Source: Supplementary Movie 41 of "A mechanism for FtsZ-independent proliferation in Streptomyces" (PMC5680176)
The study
Streptomyces venezuelae is a bacterium that grows as branching hyphae. The authors deleted ftsZ, damaged the mycelium mechanically or with lysozyme (an enzyme that digests the cell wall), and filmed what happened to it.

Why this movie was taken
It combines lysozyme pulsing with a marker for DivIVA, a protein essential for forming the hyphal elongation complex. ΔftsZ fragments expressing DivIVA-mCherry were grown in TSB medium in a CellASIC ONIX microfluidic chamber at about 32 °C. In the general pulsing protocol, four 20 min pulses are given, two at 10 then two at 100 µg/ml lysozyme, with lysozyme-free medium between them; pulse times in this file are not marked. Single panel: red is presumably DivIVA-mCherry; blue appears to be the transmitted-light image, with hyphae dark (colours are not explained). The large fixed shapes and regularly spaced dark squares are not described. Images were taken every 5–15 min; the exact interval is not known. No clock or scale bar.

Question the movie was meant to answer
Where is DivIVA-mCherry in the mutant mycelium over time, and what happens to the mycelium and the signal when lysozyme is pulsed?

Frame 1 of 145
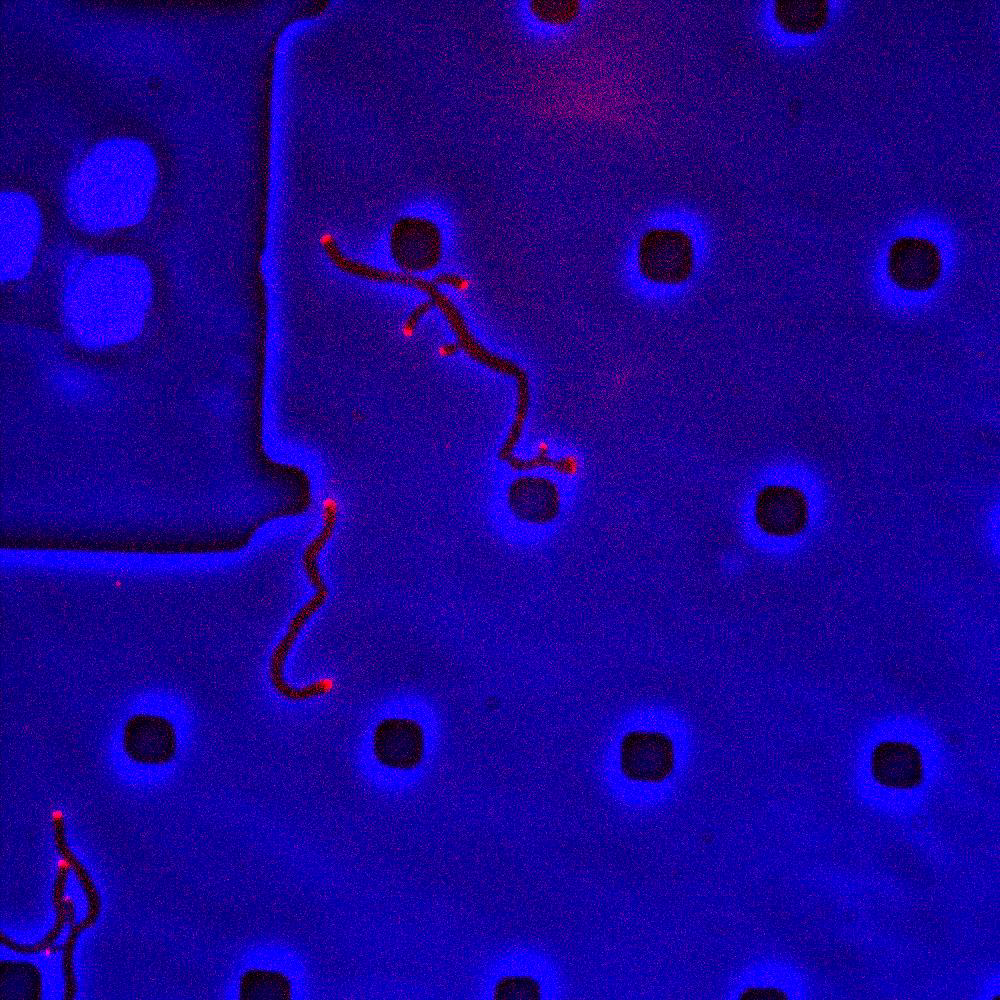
Each of these three ΔftsZ mycelial fragments lacks the cross-walls that FtsZ would build, yet it need not be one open compartment. In Streptomyces coelicolor, an ftsZ mutant still makes abundant cross-membranes, and in that species some such membranes stop cytoplasmic GFP while others let it pass (PMC4909990). Hyphae extend at their tips, where DivIVA gathers on the curved membrane and, with partner proteins, directs new peptidoglycan synthesis. The older side wall stays largely inert until a new DivIVA cluster starts a branch there. The experiment probes this polarity by having lysozyme cut the peptidoglycan that holds in turgor. One weak point could then empty everything up to the nearest tight membrane, and any survivor would have to keep or rebuild its DivIVA sites to grow again.

At the start the mycelium looks intact and polarized, its hyphae evenly dark along their length, with no bulging or emptied stretches. DivIVA-mCherry sits as a compact focus at essentially every visible end, including the short side branches of the central fragment. The unbranched fragment carries a focus at both ends, so both are probably set up to grow. In the fragment at the edge of the field, smaller foci near the hyphae may be young branch sites. One frame cannot show elongation, so active growth is still an inference from DivIVA's position.

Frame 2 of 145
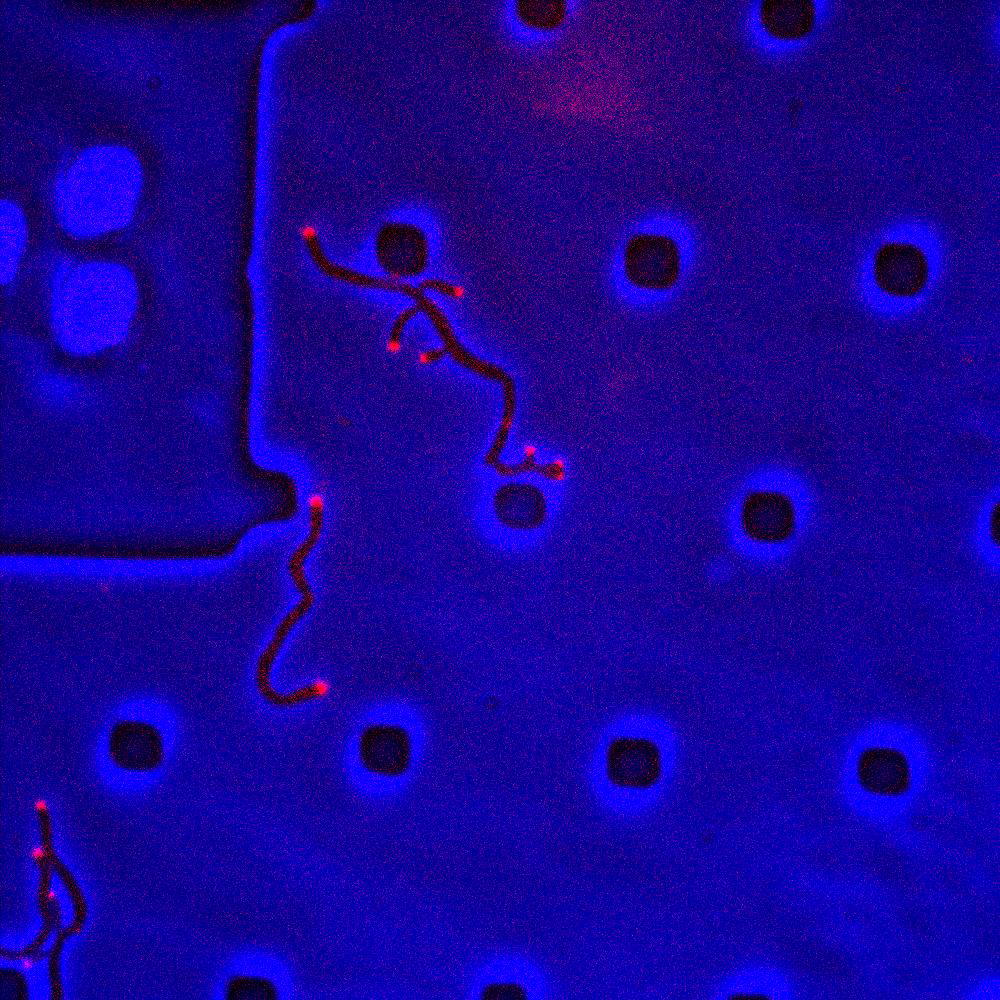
The fragments are growing at their tips, which turns the earlier inference from DivIVA's position into an observation. Measured against the chamber pillars, because the whole field drifted, most DivIVA-mCherry-marked ends moved outward by roughly half a hyphal width to somewhat more than one width. The long arm of the central fragment and the tips of the edge fragment advanced most. The unbranched fragment extended at both ends, so both are active.

DivIVA stayed as a compact focus at each advancing tip, while bends and branch points in the older hyphae kept their places. This fits wall synthesis being confined to the apex, with turgor probably stretching the newly made wall there. The crowded far end of the central fragment barely advanced; its DivIVA now looks more clearly like two adjacent foci, perhaps an apex dividing into two growth sites, though one frame cannot settle that.

No hypha bulges or empties, so lysozyme damage is not yet evident.

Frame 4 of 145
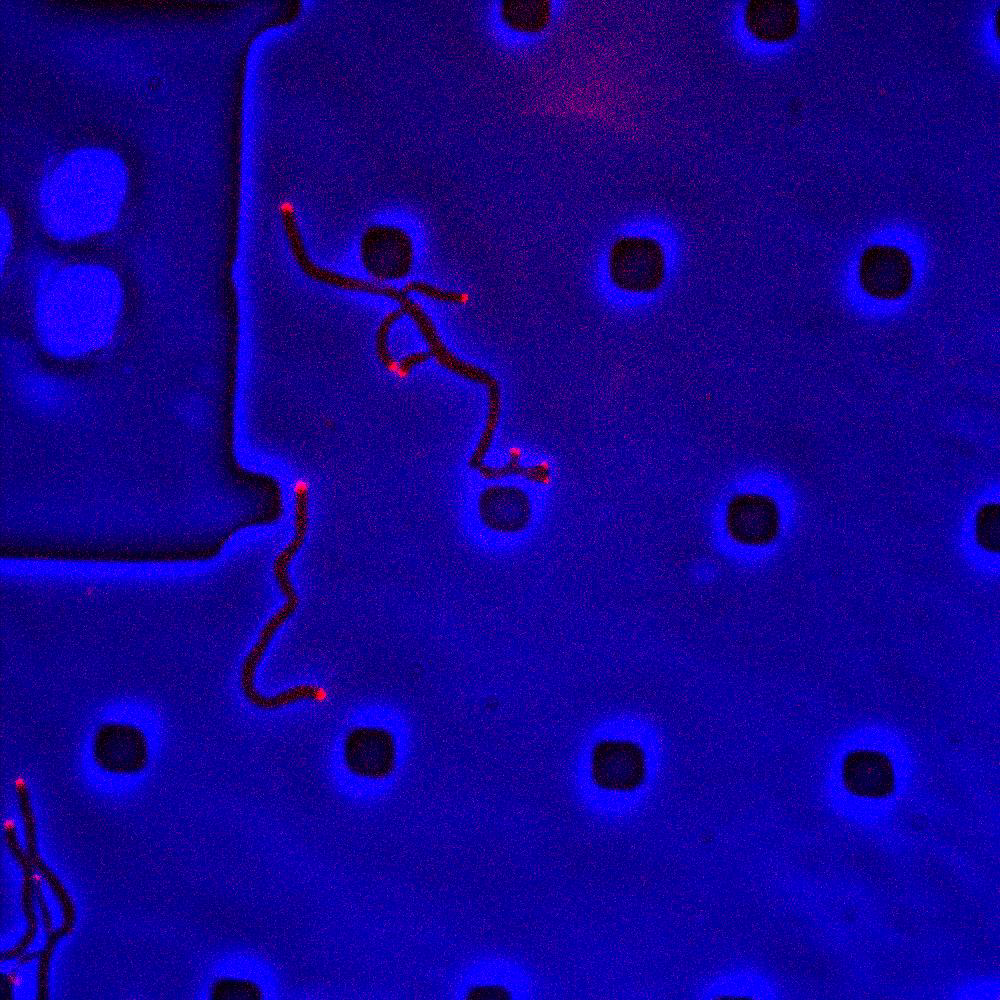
Apical growth continues steadily, and the differences between tips suggest that elongation is set locally even within one connected fragment. Relative to the chamber pillars, the central fragment's long arm and the edge fragment's leading tips advanced by about two hyphal widths, and both ends of the unbranched fragment by about one and a half. Each kept its compact DivIVA focus, so the polarity complex travels with the newly built apex.

The central fragment's crowded far end stayed almost still despite its DivIVA foci, so DivIVA's presence alone does not guarantee fast extension. Its paired foci are now somewhat farther apart, which favours two separate sites. Two of that fragment's side branches grew until their tips met; their foci remain distinguishable, so contact does not show fusion.

One small focus in the edge fragment moved forward along the neighbouring hyphae, so it is better read as a growing branch tip than as a fixed branch site. The walls show no sign of lysozyme damage.

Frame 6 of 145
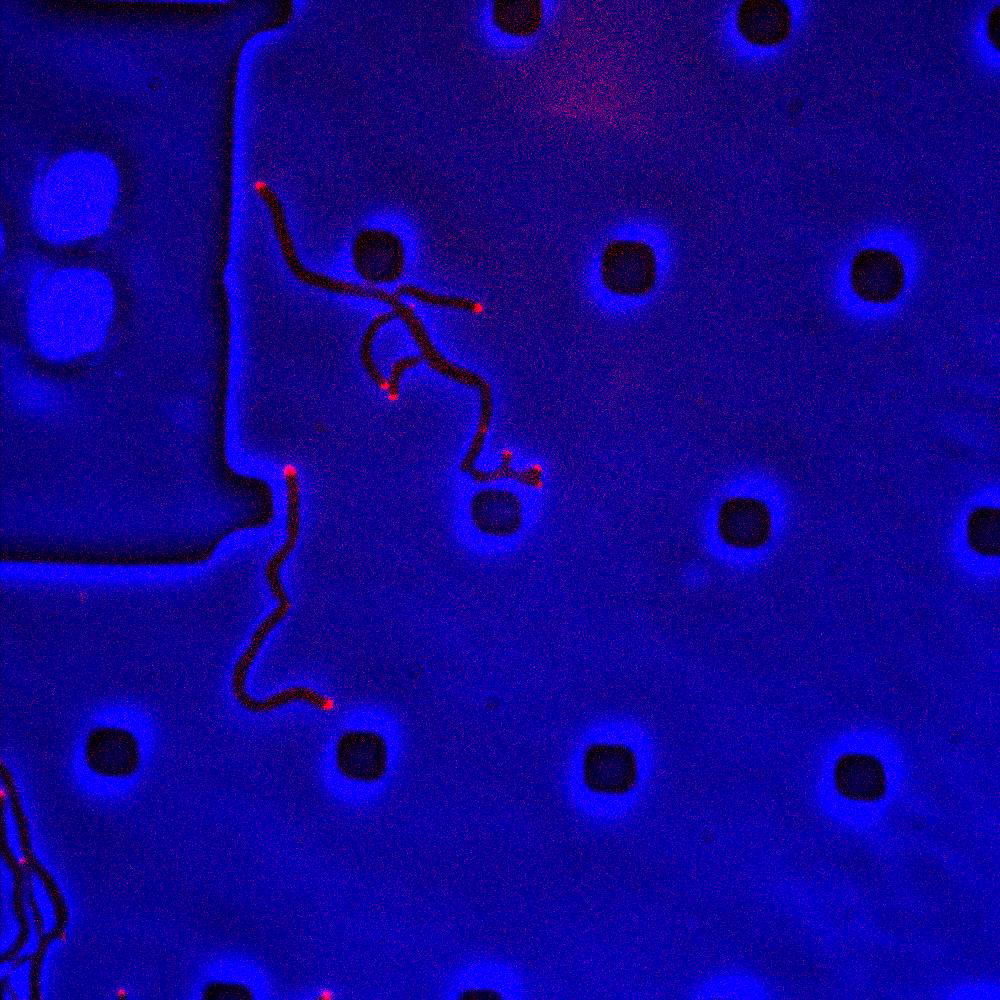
The mycelium keeps extending from its existing tips and may be preparing new ones on the older wall. A faint DivIVA-mCherry spot partway along the central fragment, between its bend and its crowded far end, is not new: it could already be picked out in the earlier frames and has stayed at the same place, so it is a stable lateral cluster that has not yet made a branch. Another candidate lies beside the main branch junction, and a third on the outer side of a bend in the edge fragment. In S. coelicolor, new lateral foci break off from tip clusters and branches follow once a focus is large enough (PMC3297577). These spots are weak and no bulge accompanies them, so they are only candidate sites.

Relative to the pillars, the long arm gained more than two hyphal widths and the unbranched fragment's ends about one and a half to two each, while the crowded end again barely moved. The two side branches that met kept growing alongside each other with separate foci, which further argues against fusion. Two DivIVA-marked tips, probably from hyphae outside the view, have grown into the field's lower margin. There is still no visible wall damage.

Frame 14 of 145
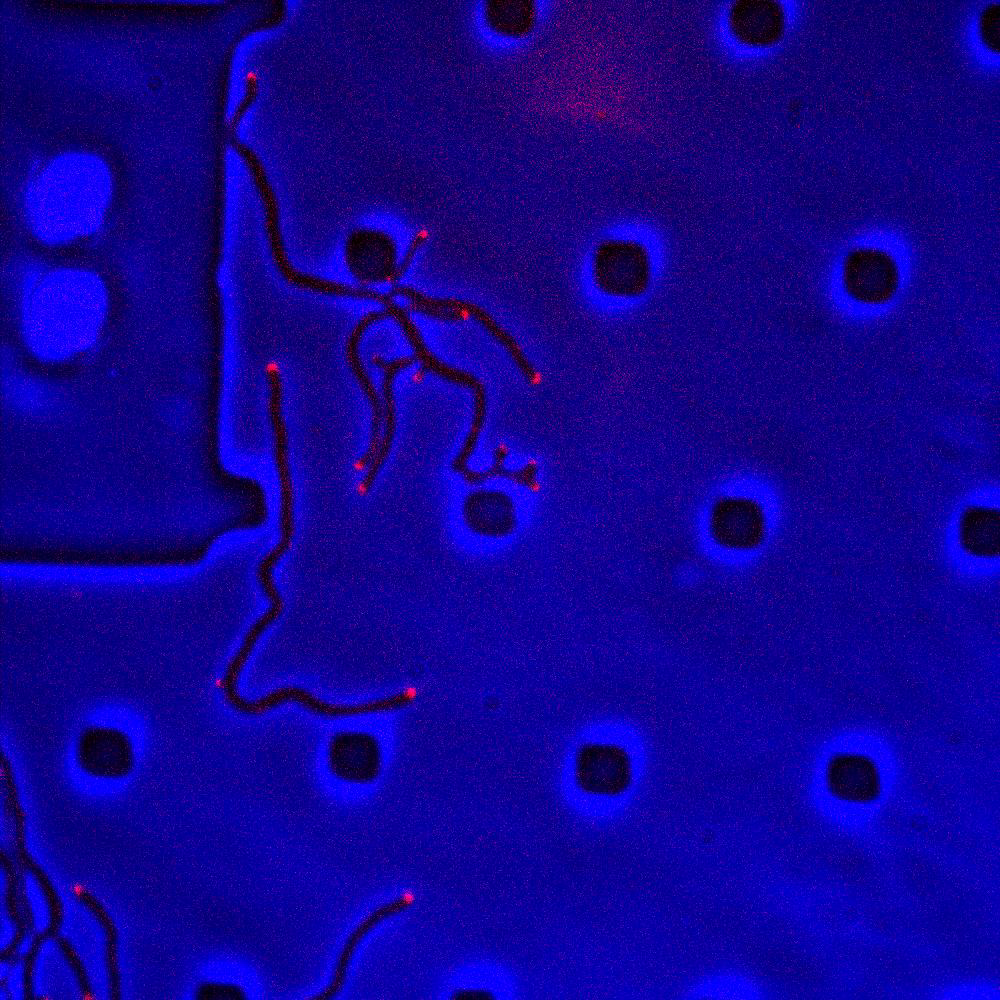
The mycelium has moved from extending existing tips to multiplying them, and its DivIVA foci predicted several of the new branches. The faint focus beside the central fragment's main junction now leads a branch growing along the neighbouring arm. A second focus, first seen near the adjacent pillar, has driven out a thin branch. The candidate at the edge fragment's bend also seems to have become a growing hypha. The spot near the crowded end faded without branching, so not every faint spot becomes a tip. Newer foci mark short buds near the side-branch base and the outer side of the unbranched fragment's bend, where curvature may favour assembly.

The long arm met the chamber wall and turned away with its focus still leading, probably redirected mechanically; its new segment looks thinner, or lies out of focus. Both ends of the unbranched fragment gained roughly eight to ten hyphal widths, a little over one width per frame, while the crowded end stayed nearly still. DivIVA remains in compact foci and no hypha shows lysis.

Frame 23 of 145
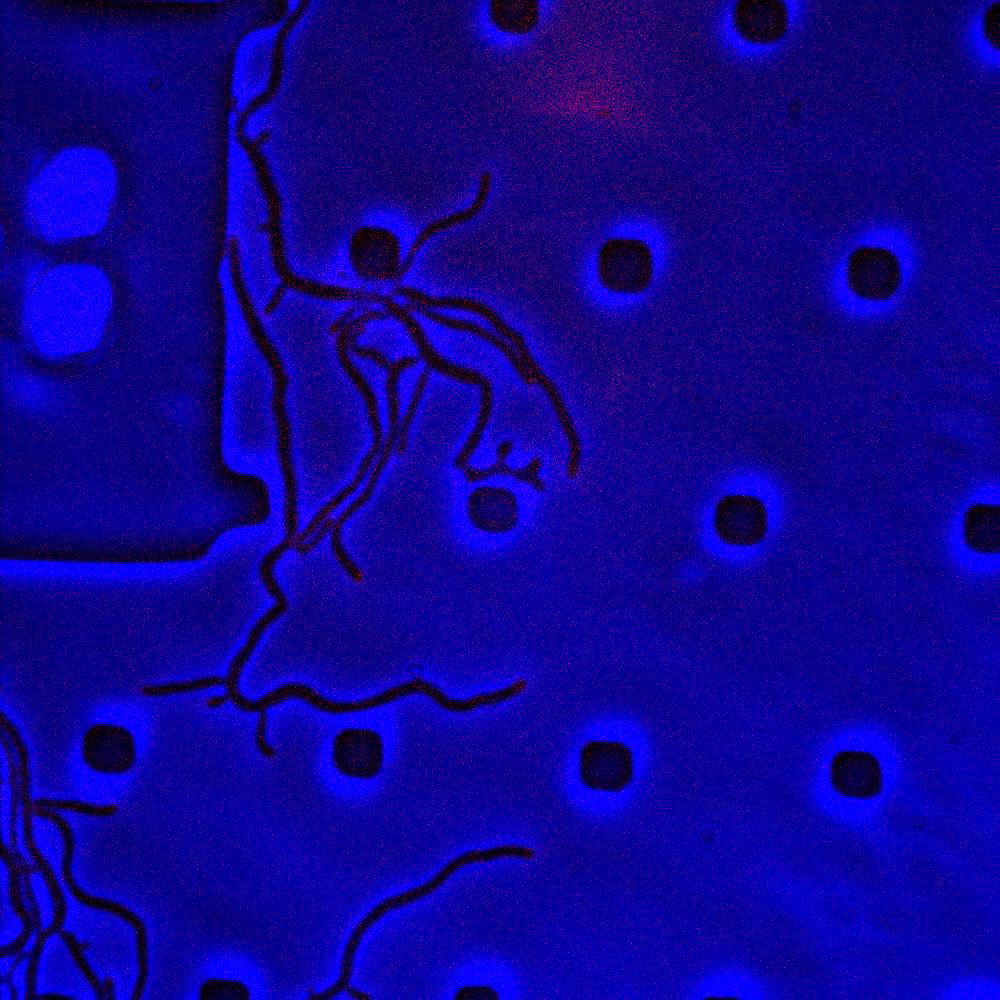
The mycelium is still growing by apical extension while more of the older wall becomes branching territory. The formerly unbranched fragment has put out a long lateral hypha where DivIVA marked its bend, a second branch that now hooks at its tip, and a small bud nearby. The bud near the central fragment's side-branch base is now a long hypha, and short branches stud the long arm behind its advancing tip, which has left the view. The crowded end remains nearly still, so growth capacity is still very unequal.

Growth may be faltering elsewhere. The lone hypha near the lower margin had gained about one and a half hyphal widths per frame, but only about half a width in the last one, and the edge fragment's free side branch slowed with it. The two larger fragments kept their pace.

Sharp DivIVA-mCherry foci are almost absent now, but this is probably loss of focus: growing tips dimmed together and recovered more than once in this interval while elongation continued, so the polarity complexes need not have dispersed.

One of the central fragment's paired side branches turned aside while still about two hyphal widths from a short branch of the neighbouring fragment, which reached it only afterwards. Contact therefore did not cause the turn. No bulging or lysis is visible, so any lysozyme given so far has caused no overt damage.

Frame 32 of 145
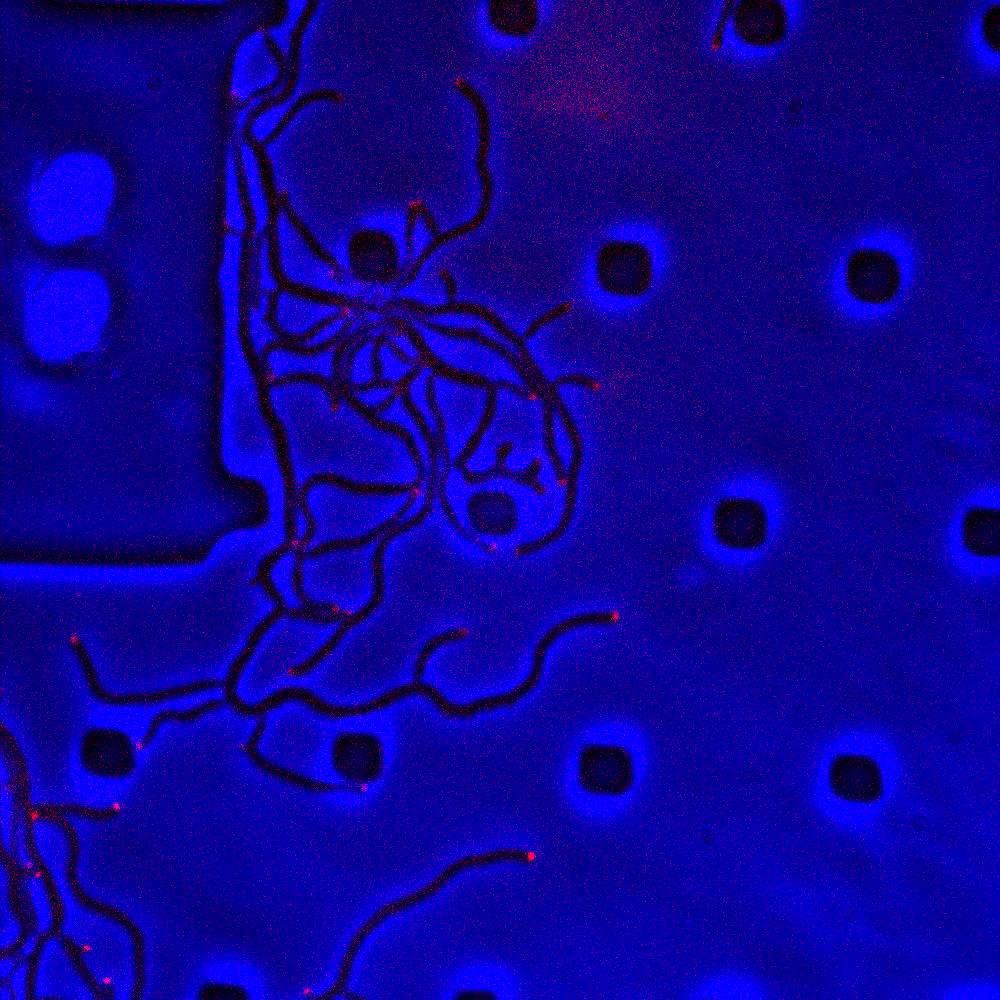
The two upper fragments are now branching densely. Several buds on older wall have become long hyphae, and leading tips on both fragments have advanced by roughly ten hyphal widths. DivIVA-mCherry is again sharp at most visible tips. The foci returned together, without any matching change in growth, so the earlier fading was optical rather than dispersal of the polarity complex.

Growth has stopped in the edge fragment and in the lone hypha near the lower margin. The slowing seen at the start of this interval became a complete halt within a frame, and their free tips have not measurably moved since, yet they carry some of the brightest foci. DivIVA can therefore stay clustered without driving elongation. Tips of both arresting together suggests a shared cause, perhaps lost turgor or energy, but these hyphae remain dark and no breach is visible. The central fragment's crowded end is also still, but now lacks clear foci, so arrest there may reflect loss of the polarity complex. No lysis is visible.

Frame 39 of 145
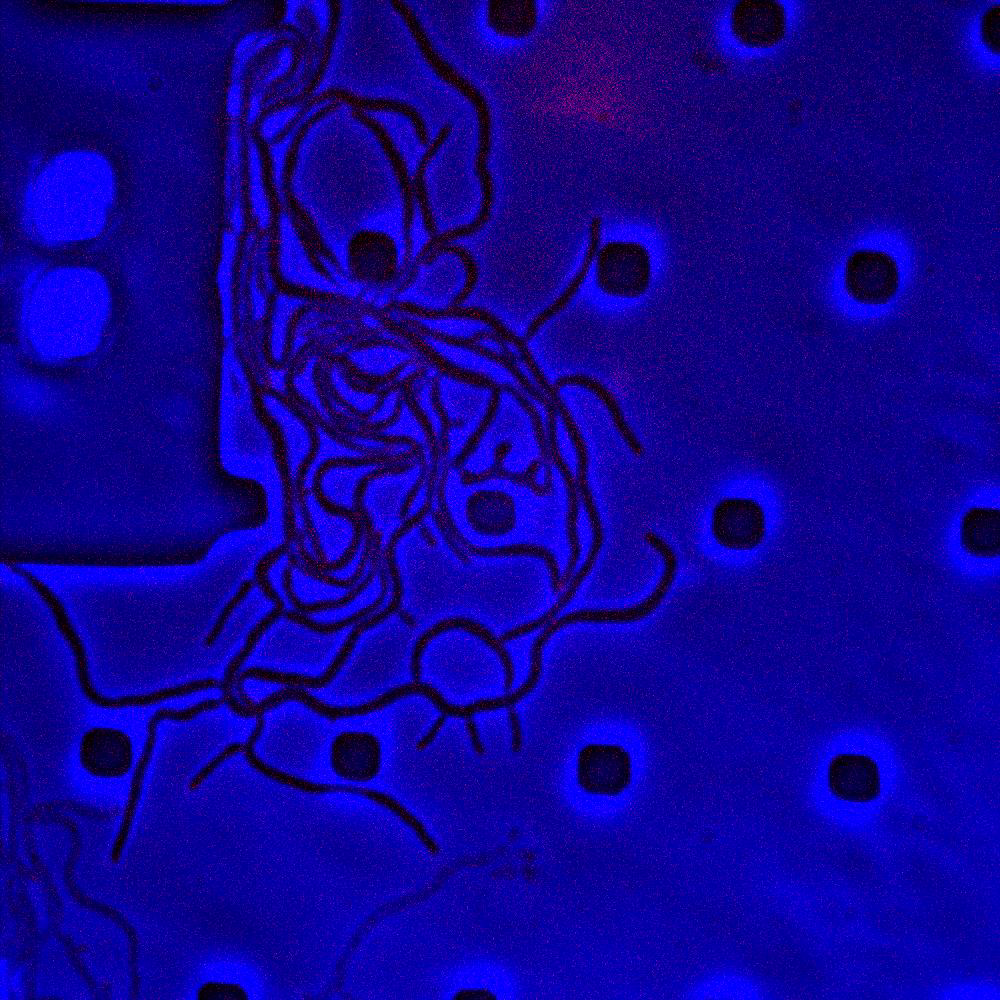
The arrested edge fragment and lone lower hypha have now probably lysed. They stayed dark for about a dozen frames after they stopped growing, then paled abruptly and together along their visible lengths, leaving faint hypha-shaped outlines. Small dark remnants appeared beside the lone hypha's apex just before its contrast collapsed, which suggests that cytoplasm was expelled through or near the tip, where the wall is newest, while much of the wall shell remained. Without cross-walls, one breach could drain everything that is not sealed by a membrane; the two may also be connected outside the view. DivIVA-mCherry foci briefly outlasted the loss of contrast, so dispersal of the polarity complex did not start the collapse.

The upper fragments share the same medium but stay dark, their free tips advancing roughly eight to ten hyphal widths and new short branches emerging from the lower arm. Lysozyme could have contributed, but it has not broken every fragment. The crowded end is still and dark, so arrest alone does not mean lysis. Foci dimmed in fast-growing tips too, so their absence now is again probably optical.

